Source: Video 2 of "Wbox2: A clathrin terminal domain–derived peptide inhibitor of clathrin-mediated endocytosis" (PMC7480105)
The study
The authors ask what the N-terminal domain of the clathrin heavy chain does in clathrin-mediated endocytosis, by overexpressing fragments of the heavy chain in cultured human cells and imaging clathrin at the plasma membrane.

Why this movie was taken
It is the TDD-expressing condition; a separate movie, Video 1, shows the control with expression suppressed by tetracycline. Human retinal pigment epithelial cells (ARPE-19/HPV-16) stably express eGFP-tagged clathrin light chain a, the only marker shown (greyscale; bright means more clathrin). They were infected with adenoviruses encoding TDD (terminal domain plus distal leg, residues 1-1,074, HA-tagged, not fluorescent) and the tTA activator, without tetracycline so that TDD is made. Imaging is live TIRF (60x, 1.49 NA, penetration about 80 nm), so only clathrin at or near the membrane against the coverslip is seen. Single panel, 1 frame per second for 7.5 min (450 frames), accelerated 50-fold for playback. No scale bar or clock is visible in the frames supplied.

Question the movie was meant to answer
How do clathrin-labelled structures at the cell surface behave over time when TDD is expressed?

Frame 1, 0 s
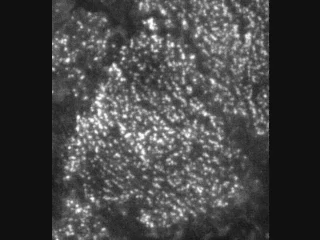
The cells are building clathrin coats on the membrane they press against the coverslip. Normally, AP2 binds PIP2 and cargo and recruits clathrin triskelia, three heavy chains each carrying a light chain. The triskelia form a lattice that curves into a pit, which dynamin cuts free, typically within tens of seconds to a couple of minutes. Each heavy chain's N-terminal domain docks short motifs in AP2 and other endocytic proteins. TDD keeps that domain but lacks the proximal leg and trimerization region, so it should compete for those partners without building lattice or carrying eGFP-CLCa. The signal therefore reports endogenous triskelia; TDD itself is unseen, and its level in each cell is unknown.

At this moment the cells still hold abundant clathrin at the surface: hundreds of puncta cover the central cell and its neighbours, so TDD has not abolished coat recruitment. Most are small spots, probably single pits, but brighter elongated patches, notably along the central cell's left margin, could be larger flat lattices or pits too close to resolve. Some puncta line up in rows, perhaps following adhesions or actin bundles. Dim gaps between cells probably mark membrane beyond the evanescent field. One frame cannot distinguish busy turnover from stalled coats; the lifetimes of individual spots will.

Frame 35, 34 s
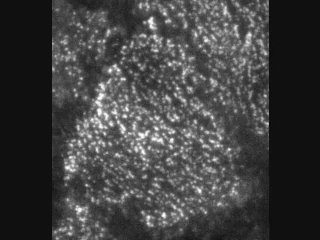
The central cell is holding most of its clathrin coats in place while a minority are remodelled. The short streaks and clusters near its middle, the rows of puncta below them and the bright patches along its left margin are still recognisable after 34 s, with little lateral movement. These coats are therefore probably anchored through adaptors and the underlying cortex rather than drifting as free vesicles.

Turnover has not stopped. Some spots at the left and upper-right margins fade, a patch low on the left margin becomes more compact and brighter, and several bright spots in the neighbour at upper left dim. Fading could mean a coat has pinched off and moved inward, disassembled without budding, or lost contact as the cell edge lifted. Clathrin alone cannot separate these.

Persistence for 34 s is still within a normal pit's lifetime, so it does not yet show stalling by TDD. The larger patches could also be long-lived plaques, which untreated cells can have.

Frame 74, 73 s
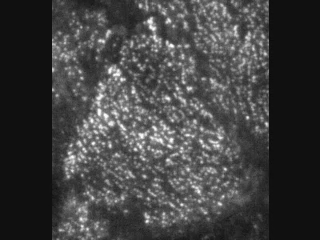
The central cell keeps its overall clathrin pattern while replacing or reshaping many individual coats. The dense mid-cell clusters and the streak beside them have now lasted about 73 s, so the cell is maintaining clathrin there, although at this density one spot could be replaced by a neighbour unnoticed. That still overlaps ordinary pit lifetimes and cannot yet be credited to TDD.

Other sites are clearly active. Inside the left margin, a spot brightens over the last 15 s or so, probably as a coat adds triskelia faster than it loses them. A bright coat at the lower edge dims early, and the compact patch low on the left margin loosens into separate puncta, so its earlier compaction was not lasting.

At the upper-left notch, faint rounded, nearly puncta-free areas spread into the dark gap. These are probably thin protrusions bringing unassembled eGFP-CLCa into the evanescent field, so changes in membrane contact may explain some edge changes.

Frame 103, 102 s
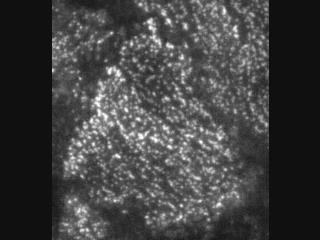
The central cell keeps a stable core of clathrin while coats around it are gained and lost. The mid-cell streak and the brightest part of the cluster at its end have now lasted about 102 s, near the upper end of ordinary pit lifetimes, so long-lived lattices or stalled pits are becoming more plausible there. Without the control, TDD cannot be named as the cause.

The streak fills in toward the cluster, probably as separate coats assemble along a shared cortical or adhesive track, while the cluster's far side thins. In the sparser area beyond the streak, one coat is brightest at about 86–90 s and is already dimming and spreading by 102 s, as if triskelion loss had begun to outpace gain or two unresolved coats were separating. Assembly therefore still works locally, but this gain is brief.

At the upper-left notch, the rounded protrusions have given way to narrow parallel streaks. The neighbour's edge has probably partly withdrawn or folded, so clathrin changes there are poor evidence of endocytosis.

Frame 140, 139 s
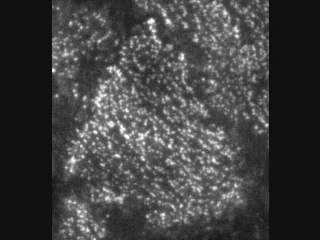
The central cell is still sorting its coats into lasting and short-lived groups. The mid-cell streak has now persisted for about 139 s and brightens, so clathrin at this site is outlasting many ordinary pits. A plaque or stalled coats would fit, but so would successive pits at a hotspot, because the streak's individual spots are not fully resolved. The adjoining cluster survives but continues to thin, so the two are not behaving as one fixed lattice.

Near the streak's upper end, one coat gains clathrin quickly until about 116 s and then more slowly to 139 s, so triskelion arrival still slightly exceeds loss. In the sparse zone above, a short curved row fades by about 120 s, so some coats still depart or disassemble despite any TDD present.

The low left margin loses many bright puncta, mostly after 120 s, leaving a smaller bright patch. Coat loss and edge lifting both remain possible.

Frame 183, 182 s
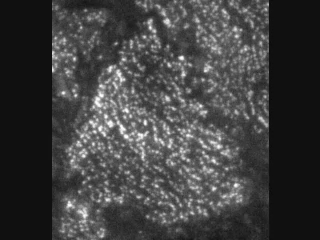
The central cell keeps clathrin at its most stable sites while coats elsewhere come and go. The mid-cell streak has now lasted about 182 s, beyond many ordinary pits, and the adjoining cluster with its short tail also holds, so its earlier thinning has not led to its loss. Slow triskelion exchange within plaques or stalled coats could sustain this, as could repeated budding at a hotspot; without the control, TDD is only a candidate cause.

Just beyond that cluster, one coat becomes prominent by about 160 s and stays bright, so local assembly is still possible. At the low left margin, the patch's outer tail goes first, then its brightest spot fades after about 168 s. This inward order favours edge retraction or lifting, though coat departure remains possible. The lower-edge patch also breaks into dimmer puncta.

The upper-left neighbour loses puncta across a widening gap, and a second puncta-poor gap opens where the central cell faces its upper-right neighbour. Both probably form as membrane withdraws or lifts, making that loss weak evidence of endocytosis.

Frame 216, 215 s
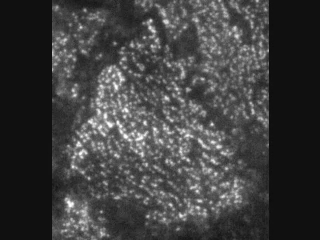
The central cell keeps its mid-cell streak site, now at about 215 s, but renews part of it. The bright coats in the streak's upper half, present since the start, dim abruptly between about 190 and 200 s, and a thinner, more continuous line takes their place. Individual coats can therefore leave, disassemble or shrink while the site stays occupied, which favours neighbouring coats or a remodelling plaque over one stalled lattice. The adjoining cluster also holds, but its short tail breaks up from about 198 s into separate, dimmer puncta.

The cell's lower-left border loses clathrin most clearly. A ring of puncta and its bright neighbours survive to about 198 s, then thin to a faint row, while puncta between there and the left corner also disappear. Neighbouring coats going together suggests the membrane is lifting or retracting, though clustered uptake or disassembly is possible. At the left corner, a bright edge row appears by 193 s, then gives way to a more inward border, supporting edge movement.

Toward the upper-right neighbour, a bright coat fades by about 198 s and a puncta-poor gap widens, probably also through changing contact. None of this isolates TDD's effect.

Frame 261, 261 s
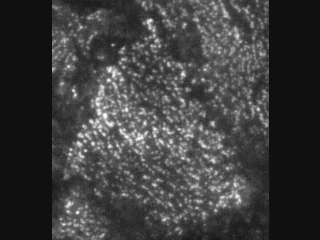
The central cell is shifting clathrin along its most persistent site. The mid-cell streak's upper part dims steadily from about 230 s and is no brighter than the surrounding puncta by 261 s. Meanwhile its lower part, beside the cluster, brightens and lengthens from about 216 to 240 s into a continuous line that still holds. Loss at one end with gain at the other suggests several neighbouring coats, or a plaque remodelled piecemeal, rather than one permanently stalled lattice. The adjoining cluster remains throughout.

The rounded lobe on the cell's upper-left side loses coats along its outer shoulder from about 239 s, leaving diffuse eGFP-CLCa beyond a narrower row of puncta. That membrane is probably lifting slightly, so unassembled or out-of-range clathrin remains faintly visible. The bright left-corner patch also loosens into separate puncta, while a few appear farther out, consistent with local spreading.

The upper-left neighbour opens a rounded, puncta-poor area by 239 s, again probably through changing membrane contact. TDD's contribution still needs the control.

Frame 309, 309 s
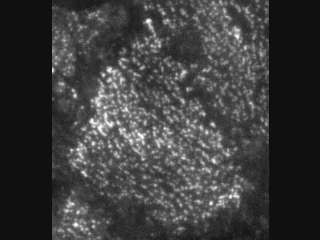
The central cell keeps its mid-cell clathrin site but lets the streak there change form. Its lower part stays a continuous bright line until about 280 s, then dims and resolves into separate puncta by 309 s. Its upper part, lost by 261 s, stays faint until about 290 s and then regains some clathrin. The cluster beside them persists. Gain and loss at different times along one line fit neighbouring coats, or a plaque that exchanges triskelia piece by piece; the site's long persistence does not require every coat within it to last.

Inside the left margin, a hook-shaped clathrin structure holds throughout, and from about 285 s a second short streak strengthens along its outer side. This could be local assembly near an adhesion or actin bundle, or coats drawn together as the edge shifts. Nearby margin puncta thin out while a narrow row marks the left corner, again probably a changing contact edge.

At the upper tip, the broad group of puncta narrows by 301–309 s to a thin stem with a bright end, probably a protrusion withdrawing along a retraction fibre. The gap beside it, facing the upper-right neighbour, is now almost free of puncta. In that neighbour, one patch brightens from about 285 s, so clathrin can still accumulate locally. TDD's share remains unresolved.

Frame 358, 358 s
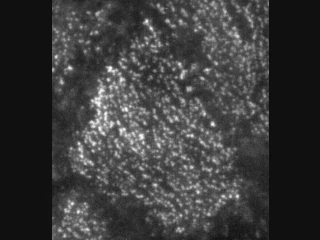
The central cell is breaking up one of its long-lived clathrin structures while leaving much of the surrounding pattern in place. The hook inside the left margin stays continuous to about 325 s, then shortens from 333 s and is left as separate puncta by 358 s, as does the short streak beside it. The hook was therefore probably a plaque disassembling piecemeal or a chain of coats departing at different times.

The mid-cell cluster shrinks around a lasting core. Its brightest coat keeps its strength throughout, while neighbours flanking it fade between about 320 and 350 s, and the lower end of the adjoining streak thins by 358 s. On the cell's right margin, an isolated coat that was already present brightens slightly to about 326 s and holds, so its triskelion gain and loss are near balance.

The neighbour's recently strengthened patch at upper right shrinks from about 325 s, showing that its gain was temporary. Puncta also thin at the left corner after 342 s, leaving haze that suggests lifting membrane. The upper stem remains, so any withdrawal there has paused. Persistence under TDD is thus uneven and reversible, and its cause remains unresolved.

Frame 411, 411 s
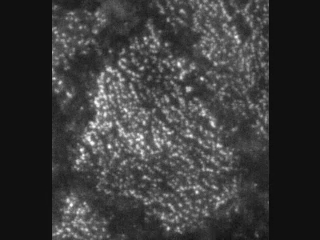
The central cell is pulling in or lifting its left corner while its mid-cell clathrin site survives. Several coats at that corner brighten briefly around 367–376 s, then the outer puncta thin between about 385 and 402 s, leaving a narrower, more inward tip by 411 s. Because neighbouring coats go in order from the outside, loss of membrane contact is more likely than synchronised budding, though some uptake or disassembly could be mixed in.

The mid-cell streak and cluster are still there at 411 s, but unevenly: the streak's upper part gains clathrin to about 380 s, whereas its lower end recovers only partly. To the right of that cluster, a second linear row is most continuous at about 376–385 s and loosens into puncta by 398–411 s, probably as coats gain and lose triskelia along a shared cortical or adhesive track.

The upper stem loses its bright end by about 385 s but keeps its shaft, and the bright coat at the lower-right corner also fades. In the gap facing the upper-right neighbour, puncta begin to return along the central cell's side, as expected if membrane there is regaining contact. Local gain and loss therefore continue beside long-lived sites; attributing that persistence to TDD still requires the control.

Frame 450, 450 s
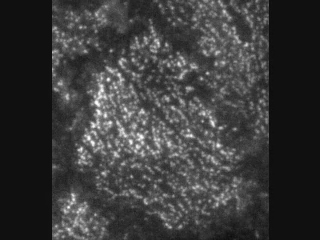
The central cell ends the recording with its mid-cell streak and cluster still in place, so clathrin has occupied that site for essentially all 450 s. That far exceeds a typical pit lifetime and fits plaques or stalled coats, although unresolved successive pits and earlier partial break-ups mean individual coats need not have lasted throughout.

Around this site, turnover continues. Inside the upper-left shoulder, a coat that was dim near 408 s refills in the same place by about 431 s and holds, so a site can regain triskelia after losing many. An isolated bright coat left of the cluster loses about a quarter of its signal, by slow disassembly, bleaching or loss of contact. The shoulder's continuous outer arch breaks up from about 424 s, with faint signal and a few puncta beyond it, suggesting that the edge is changing contact rather than simply retracting. Haze also spreads beyond the lower-right margin, probably a thin protrusion.

TDD therefore coexists with abundant, unevenly dynamic coats. In the tetracycline-suppressed control, fewer spots last beyond two minutes, which fits slower coat turnover under TDD, although this movie alone cannot say whether those coats fail to bud.

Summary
The cells build clathrin coats on the membrane facing the coverslip. Adaptors such as AP2 normally recruit triskelia, and the lattice curves into a pit that is cut free. TDD keeps the adaptor-binding domain but cannot trimerize, so it should compete for partners; its level here is unseen.

Coats stay abundant from 0 to 450 s. The central cell's mid-cell streak and adjoining cluster occupy the same site throughout, but their parts turn over: bright coats in the streak dim at 190–200 s, its upper part fades from 230 to 261 s while its lower part fills in, and by 309 s the line is puncta. Around it, coats come and go: one beyond the cluster appears by about 160 s and stays, while a hook inside the left margin breaks up by 358 s. The cell also changes its contact with the coverslip. Its lower-left border loses coats after 198 s and its left corner moves inward at 385–411 s, so loss there probably reflects lifting or withdrawal more than endocytosis.

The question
Under TDD, clathrin structures remain numerous and unevenly dynamic, with an unusually long-lived share. Tracked in the same way, about 37% of spots present at a given moment last another 120 s, against 24% in the Video 1 control; about 10% against 5% stay occupied for the whole recording. Crowding does not explain this, because artificially doubling the control's density does not raise its value. The companion AP2 movies agree (about 62% with TDD, 24% without). For comparison, pits in this cell line most often last about 26 s (PMC7192580), whereas plaques in other cells last 2–16 min (PMC2731173). TDD-expressing cells also give more tracks under 20 s, but most of that excess is dim spots and may be detection flicker. So TDD probably slows turnover of many coats without abolishing assembly. Each condition is one movie, successive pits can share a site, and nothing here reports scission or cargo uptake.

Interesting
First, many coats lie in roughly parallel diagonal rows across the central cell from start to end, while the sparser control field shows no such alignment. Actin bundles or adhesions may organise where coats form. The alignment is clear, its cause a guess; imaging actin and paxillin together, then depolymerizing actin, would test it.

Second, the mid-cell streak loses clathrin at one end while gaining it at the other at 216–261 s. This could be a plaque exchanging triskelia or a hotspot for repeated budding. I am confident that the site persists, unsure of the mechanism. FRAP with super-resolution imaging of clathrin, AP2 and dynamin would help separate these.

Third, puncta-poor gaps widen between the central cell and its upper neighbours. The one facing the upper-right neighbour opens from about 120 s, is widest near 330 s and then partly refills. The cells may be changing their contact with the coverslip, perhaps from ordinary motility, infection or TDD. The widening is clear; membrane lifting is probable. A membrane dye in TIRF plus interference reflection imaging would test lifting, and empty-virus and tetracycline controls would test the cause.

